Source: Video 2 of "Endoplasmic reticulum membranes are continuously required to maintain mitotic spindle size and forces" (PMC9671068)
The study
The authors use microinjection into living syncytial Drosophila embryos, where many nuclei share one cytoplasm, to study how the endoplasmic reticulum (ER) is organised during the nuclear division cycle and whether it matters for the mitotic spindle.

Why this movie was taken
It is a FRAP (photobleaching) experiment on the ER in interphase. The embryo expresses GFP-tagged Rtnl1, an ER membrane-shaping protein, and was injected with the Cdk inhibitor p27 (4 mg/ml) to arrest it in interphase. Single panel, inverted contrast: darker means more Rtnl1-GFP. Nuclei are not separately labelled. Single confocal plane, one frame every 0.5 s; the printed clock runs from 0.0 to 99.5 s, relative to the pre-bleach frame. Bleaching was done at the second time point. According to the paper, two nuclei were bleached in distinct small circular regions (spindle pole region or equator); the circles are not drawn in the two frames seen. Scale bar 10 µm.

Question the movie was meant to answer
What happens to the Rtnl1-GFP signal in the bleached regions over time, and does it depend on the region?

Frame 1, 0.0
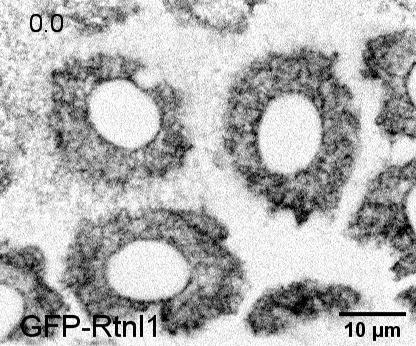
The embryo is a syncytium: its nuclei share one cytoplasm, but each gathers its own territory of ER. Rtnl1 inserts into the ER membrane as a hairpin and favours high curvature, so Rtnl1-GFP mainly reports tubules and sheet edges. In normal cycles, rising Cdk1 activity drives mitotic entry and the ER gathers around the spindle and its poles; here p27 has been injected to block Cdk activity and hold the embryo in interphase.

The frame fits that arrest. Rtnl1-rich ER forms a thick, mottled collar around smooth oval nuclei roughly 9 to 12 µm across, which exclude the reporter, as expected with nuclear envelopes closed. No spindle-shaped ER is visible. The mottling is probably a dense network too fine to resolve. Rtnl1 is unevenly distributed, with denser patches, some at pointed outer margins; whether these mark centrosomes cannot be told without a label. Little signal lies between territories, so any ER links there are sparse or out of this plane.

This is the pre-bleach reference. Bleaching will destroy GFP fluorescence locally without removing the protein, so returning signal would report Rtnl1 arriving from unbleached membrane. Comparing the pole region with the equator asks whether Rtnl1 is equally mobile in both, or held back at one.

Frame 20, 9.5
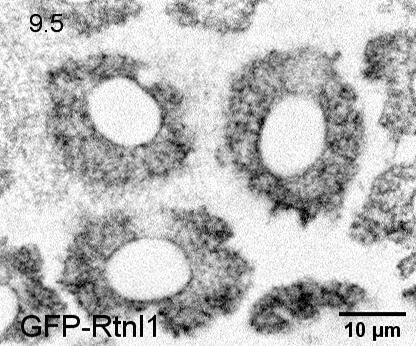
Rtnl1-GFP is moving back into both bleached patches, so much of the reporter is mobile and the bleached membrane is continuous with the ER around it. At 0.5 s, spots roughly 5 µm wide are nearly empty: one at an end of a nucleus's long axis, the other on the long side of its neighbour. These are probably the pole and equator targets, though no centrosome label confirms it. Both refill over the next seconds but remain much paler than their surroundings at 9.5 s. Set against unbleached ER in the same territory, the end-of-axis spot has regained about 35% of its starting level and the long-side spot about 22%.

The end-of-axis spot loses its sharp rim and becomes a broad, shallow pale zone, as expected if bleached and fluorescent proteins exchange by diffusion along the membrane. Flow of ER could contribute; new synthesis would be far too slow. The long-side patch lags, but it spans the whole collar, leaving mainly its two flanks to supply protein, so geometry may explain this. The unbleached neighbour keeps its signal and nuclei stay closed to the reporter, consistent with continued interphase arrest.

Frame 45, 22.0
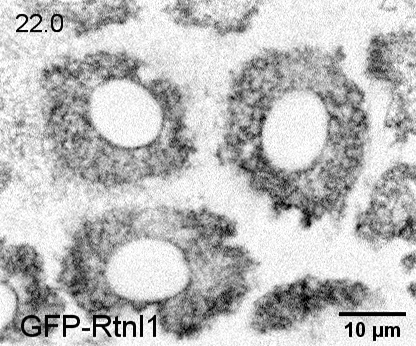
Rtnl1-GFP keeps spreading into both bleached patches, but more gradually than in the first seconds. The end-of-axis spot remains a shallow pale zone, at roughly two thirds of the level of the rest of its collar, although it was denser than average before bleaching. The long-side patch has gone from an almost open gap to a pale grey bridge that rejoins its two flanks, at about half the level of the rest of its collar. Against their own starting levels the two spots are now close, at about 54% and 49%. Slowing is expected of diffusion, because the concentration difference driving the exchange shrinks as the patches fill. The earlier lag of the long side fits supply from only two sides, so it does not yet show that Rtnl1 is less mobile at the equator.

The ends of the long axis are not uniformly rich in Rtnl1: an untargeted end of the long-side-bleached nucleus is also pale. Full recovery at either spot may therefore not mean matching the densest ER.

The fine mottling rearranges while the collars and the dense marginal spikes persist, which suggests a network that probably remodels locally within stable territories. The nuclei still exclude the reporter, in keeping with the interphase arrest.

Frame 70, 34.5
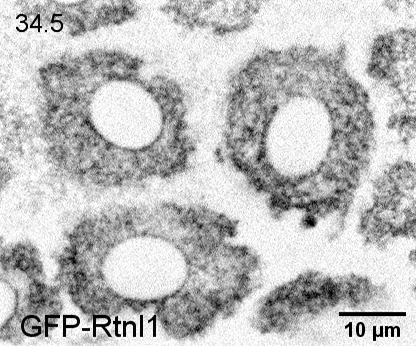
Rtnl1-GFP return is slowing in both patches well short of its starting level. The long-side bridge has gained a little and its border with the flanks has blurred, but it is still clearly paler. The end-of-axis zone has hardly changed since 22 s and is also still pale above the nucleus. Both now sit near 55% of their pre-bleach level relative to unbleached ER, so the two regions have converged. This supports the reading that the early equatorial lag owes much to a narrow, two-sided supply. The stall suggests that some Rtnl1 exchanges slowly; slow routes through a convoluted network, or bleached ER above and below the plane, could look the same.

The ER network is not static. The nucleus bleached at its end shifts about 0.8 µm away from that end within its collar, leaving thicker ER behind it. Cytoplasmic flow or cytoskeletal forces probably move it, although a slight change of plane could mimic this. Ahead of it, a marginal ER spike condenses into a rounded knob by about 30 s; whether the knob stays connected is unclear. Such movement could contribute slightly to refilling, but came after most of it. The nuclei still exclude Rtnl1, consistent with sustained interphase.

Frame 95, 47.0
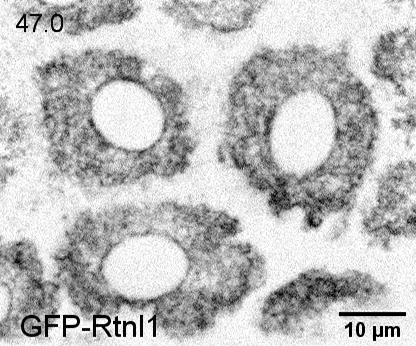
Rtnl1-GFP is close to a plateau in both bleached regions, and the plateau is incomplete. The first 40 s fit a half-time of about 6 s at the end-of-axis spot and about 10 s on the long side, both levelling at roughly 60% of the starting level relative to unbleached ER. The end-of-axis zone is still somewhat paler than ER to either side, and the long-side bridge is paler than its flanks. A slowly exchanging fraction of similar size in both places is the simplest reading. Reticulons can assemble into small oligomers (PMC10373298), which might slow some of the protein, but nothing here reports assembly.

Meanwhile, the nucleus bleached at its end reverses direction. It drifts slightly farther from that end until about 38 s, then moves back by roughly 0.7 µm by about 45 s. Its profile keeps nearly the same size and its neighbours move much less, so local forces are likelier than a plane change. Microtubules pulling or pushing on it are a guess; cytoplasmic flow could also do this.

As the nucleus withdraws, the ER at its opposite end loosens and thin strands appear beside it, probably membranes stretched or aligned by the movement. The marginal knob now joins the collar by a broader neck, so it is probably an extension of this ER rather than a detached fragment. Nuclei still exclude Rtnl1, as in interphase.

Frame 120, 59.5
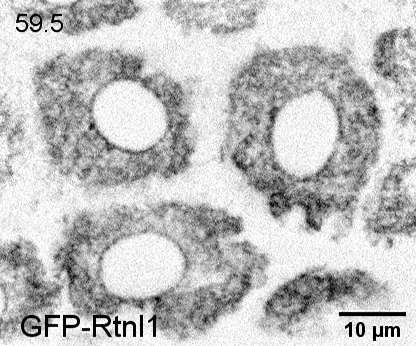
Rtnl1-GFP exchange has stalled and the main activity is now rearrangement of the ER itself. Neither bleached region has made a lasting gain since 47 s: both remain near 60% of their starting level relative to unbleached ER, the end-of-axis zone faintly paler than ER to either side and the long-side bridge more plainly so. Both are thus at an incomplete plateau, with no clear difference between the two regions.

In the territory bleached on its long side, the untargeted pale end opens into a reporter-poor cleft beside the nucleus. It shows by about 55 s and is larger by 59.5 s, with denser ER along one border. This is not bleaching: ER there has probably parted or moved out of the plane. The nucleus sits about 0.5 µm farther from the cleft, so a shared cytoskeletal or cytoplasmic force is possible, but unproven.

The marginal knob on the other bleached territory is now a blunt prong broadly joined to its collar, supporting an extension of that ER. A faint thread between this territory and the unbleached one may be a sparse ER link. Nuclei still exclude Rtnl1, consistent with interphase.

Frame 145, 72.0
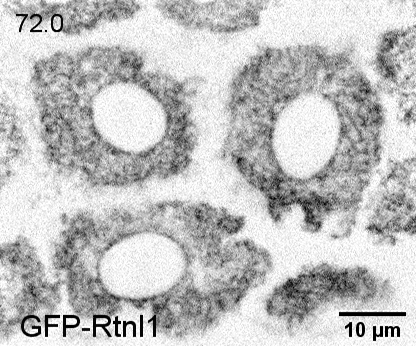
The ER keeps remodelling, and the long-side bridge starts to gain Rtnl1-GFP again. After about 25 s of little change it rises from roughly 57% to 69% of its starting level relative to unbleached ER, though it stays paler than its flanks. A renewed rise after a plateau is not expected of simple diffusion, so ER moving into the bridge, or into this plane, may contribute. The end-of-axis region also reads higher, but a pale zone persists beside the nucleus there, so shifting ER may account for that gain.

In the long-side-bleached territory, the cleft beside the nucleus changes shape. Mottled, Rtnl1-bearing ER occupies much of its outer part, while the pale gap next to the nuclear end persists and slightly enlarges. The opening has thus been displaced toward the nucleus: ER network probably moved or extended into its outer part, although membrane entering from another plane could look the same. The adjoining nucleus barely moves, so nuclear displacement is unlikely to drive the change.

The marginal prong of the other bleached territory merges further into a dense ER band at its base. The faint thread toward the unbleached territory fades from about 66 s and is not evident at 72.0 s; a link probably broke, retracted or left the plane. Nuclei still exclude Rtnl1, consistent with interphase.

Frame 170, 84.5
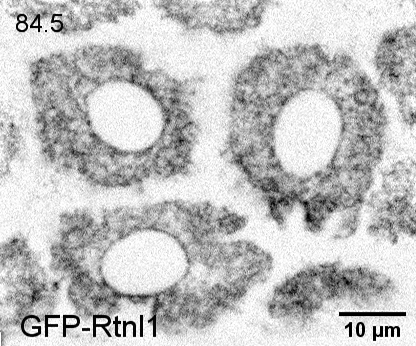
The long-side bridge fills markedly while its nucleus moves toward it, so this region is not at a steady state. Its Rtnl1-GFP climbs from about 69% to 88% of its starting level relative to unbleached ER. The bridge thins only slightly and its total signal rises, so squeezing by the nucleus cannot explain all of the gain; ER entering the bridge or the plane is likely to add to exchange. The end-of-axis region gains nothing comparable, and ER close to that end of the nucleus is still paler than to either side.

All three central nuclei shift, by about 0.3 to 0.6 µm, within collars whose outlines change little. The unbleached nucleus goes a different way from the two bleached ones, so sample drift alone is unlikely; microtubule-based or cytoplasmic forces are a guess. As the long-side-bleached nucleus moves toward its bridge, a pale ER gap opens further behind it, crossed by a thin Rtnl1-bearing rim hugging the nucleus, probably ER at or near the nuclear envelope. A notch also forms in the collar margin at one flank of the bridge.

In the end-bleached territory, a ring about 3 µm across emerges by about 82 s. It could be a tubule loop or ER wrapping an organelle. The cleft persists as a pale pocket beside the nuclear end, and the marginal prong persists. Nuclei still exclude Rtnl1, so the arrest holds.

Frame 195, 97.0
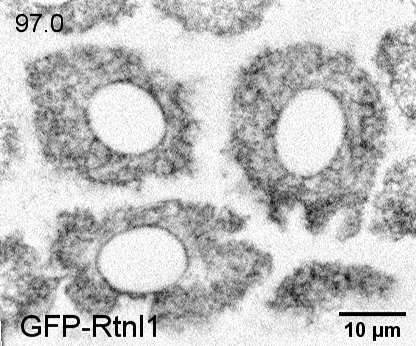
The long-side bridge completes its late filling as the ER network continues to rearrange around it. Its Rtnl1-GFP rises from about 88% to nearly its full starting level relative to unbleached ER, and it is now as dense as, or denser than, neighbouring parts of the collar. Its nucleus creeps about 0.5 µm farther toward it while the bridge thins by only about a tenth, so compression is probably a minor part and ER entering the bridge or the plane a larger one. The end-of-axis region does not share this gain and stays somewhat paler than ER to either side, so the late difference may reflect ER movement rather than mobility.

The ring in the end-bleached territory is still recognisable at about 92 s and then merges into a dense, looped chain by about 95 s. It was short-lived or left the plane; a loop of remodelling ER now seems likelier than a lasting wrap around an organelle. Near there, the mottle gives way to fine strands along the nuclear flank by 93 to 97 s, probably aligned tubules or sheets seen edge-on. In the same territory, a pale marginal lobe beside the prong fills into a fuller extension.

As the long-side-bleached nucleus leaves its ER gap behind, the thin perinuclear rim stays intact. The nuclei still exclude Rtnl1, consistent with continued interphase arrest.

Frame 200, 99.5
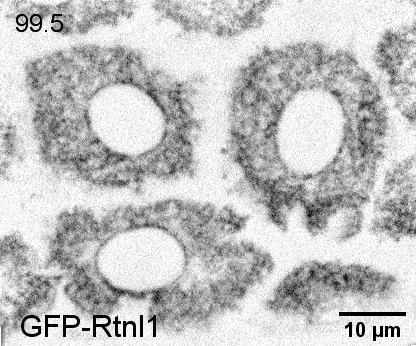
Over these last 2.5 s the ER changes little, and Rtnl1-GFP shows no clear net gain in either bleached region. The end-of-axis zone is still a little paler than the ER to either side, while the long-side bridge is as dense as nearby collar. Molecules presumably keep exchanging; where bleached and fluorescent protein have mixed, that traffic no longer changes the signal.

The long-side-bleached nucleus edges only about 0.15 µm along its long axis, away from its untargeted pale end, and the reporter-poor pocket between the nucleus and that end remains open. So small a step is near the limit of what can be resolved and needs no particular force. The strands beside the end-bleached nucleus keep their overall arrangement, their finer changes being no larger than frame-to-frame noise.

Nuclei exclude Rtnl1 to the end, so the arrest holds. Most Rtnl1 is mobile at both sites, but the first minute brought only partial return at each, and the late filling of the bridge came with movement of its nucleus. Recovery curves from several nuclei would be needed to show a regional difference.

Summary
In this p27-arrested syncytium, each nucleus keeps its own territory of Rtnl1-rich ER. The closed nuclei exclude the reporter and no spindle-shaped ER forms. At 0.5 s, bleaching had nearly emptied two spots about 5 µm wide, one at an end of a nucleus's long axis and one on the long side of its neighbour. Rtnl1-GFP returned quickly at first, then more slowly, as expected of diffusion through continuous membrane. By about 25 s both spots had regained roughly half of their starting level relative to unbleached ER, and they stayed near 55 to 65% until about 60 s. The long-side bridge then filled further, to nearly its full level by 97 to 99.5 s, while its nucleus moved about 1 µm toward it.

The ER meanwhile remodelled within persistent territories. The end-bleached nucleus shifted and returned between about 25 and 45 s, a cleft opened near 55 s and later became a pocket beside the nucleus that lasted to the end, and a marginal knob became a prong. Microtubule or cytoplasmic forces are possible causes, but neither was labelled. The nuclei stayed closed to 99.5 s.

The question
Rtnl1-GFP recovers in both bleached regions, so more than half of it is mobile in interphase ER within a minute. The long-side region refilled more slowly at first (half-time about 10 s, against about 6 s at the end of the axis), but both reached a similar incomplete plateau near 60%. About 40% thus did not return in the first minute; slowly exchanging Rtnl1, slow supply or bleached ER above and below the plane could explain it.

The movie shows clearly that the signal returns, and gives no sign that the plateau depends on region. The early lag may be geometry, because the patch spanning the collar was fed mainly from two sides. The bridge's late second rise coincided with nuclear and ER movement, so it should not be read as mobility alone. There is one nucleus per region, and no centrosome label confirms the pole. Small differences need replicated curves. The key frames are 0.0, 0.5, 9.5, 22.0, 59.5, 84.5 and 99.5 s.

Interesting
1. Nuclear profiles enlarge by roughly 7% in both axes (11 to 14% in area) between 0.0 and 99.5 s. Meanwhile the end-bleached and unbleached nuclei move about 2.5 µm apart, while the long-side-bleached and unbleached ones, spaced at nearly a right angle to that pair, come about 2.5 µm closer. Nuclei might keep growing by import during arrest, while cytoplasmic flow stretches the array. Confidence is high for the changes and low for the cause, since focal drift or flattening could contribute to the growth. Measuring volumes in z-stacks, with and without import blocked, would test this.

2. The long-side bridge gains about a third more total Rtnl1 signal after a plateau, between about 60 and 99 s, while thinning only by about a tenth. ER may be drawn into the bridge as the nucleus moves, leaving gaps elsewhere in the same collar. Confidence is high for the gain and low for the cause, because membrane could have entered the plane. Fast volumetric imaging with a luminal ER marker and labelled microtubules, before and after colchicine, would test this.

3. A thin Rtnl1-bearing rim hugs the nucleus across ER gaps at 84.5 to 99.5 s. It could be Rtnl1 in the outer nuclear membrane or closely apposed ER. Confidence is high that the rim exists and low on its identity. Super-resolution imaging with a nuclear pore marker, or immuno-EM, would test this.

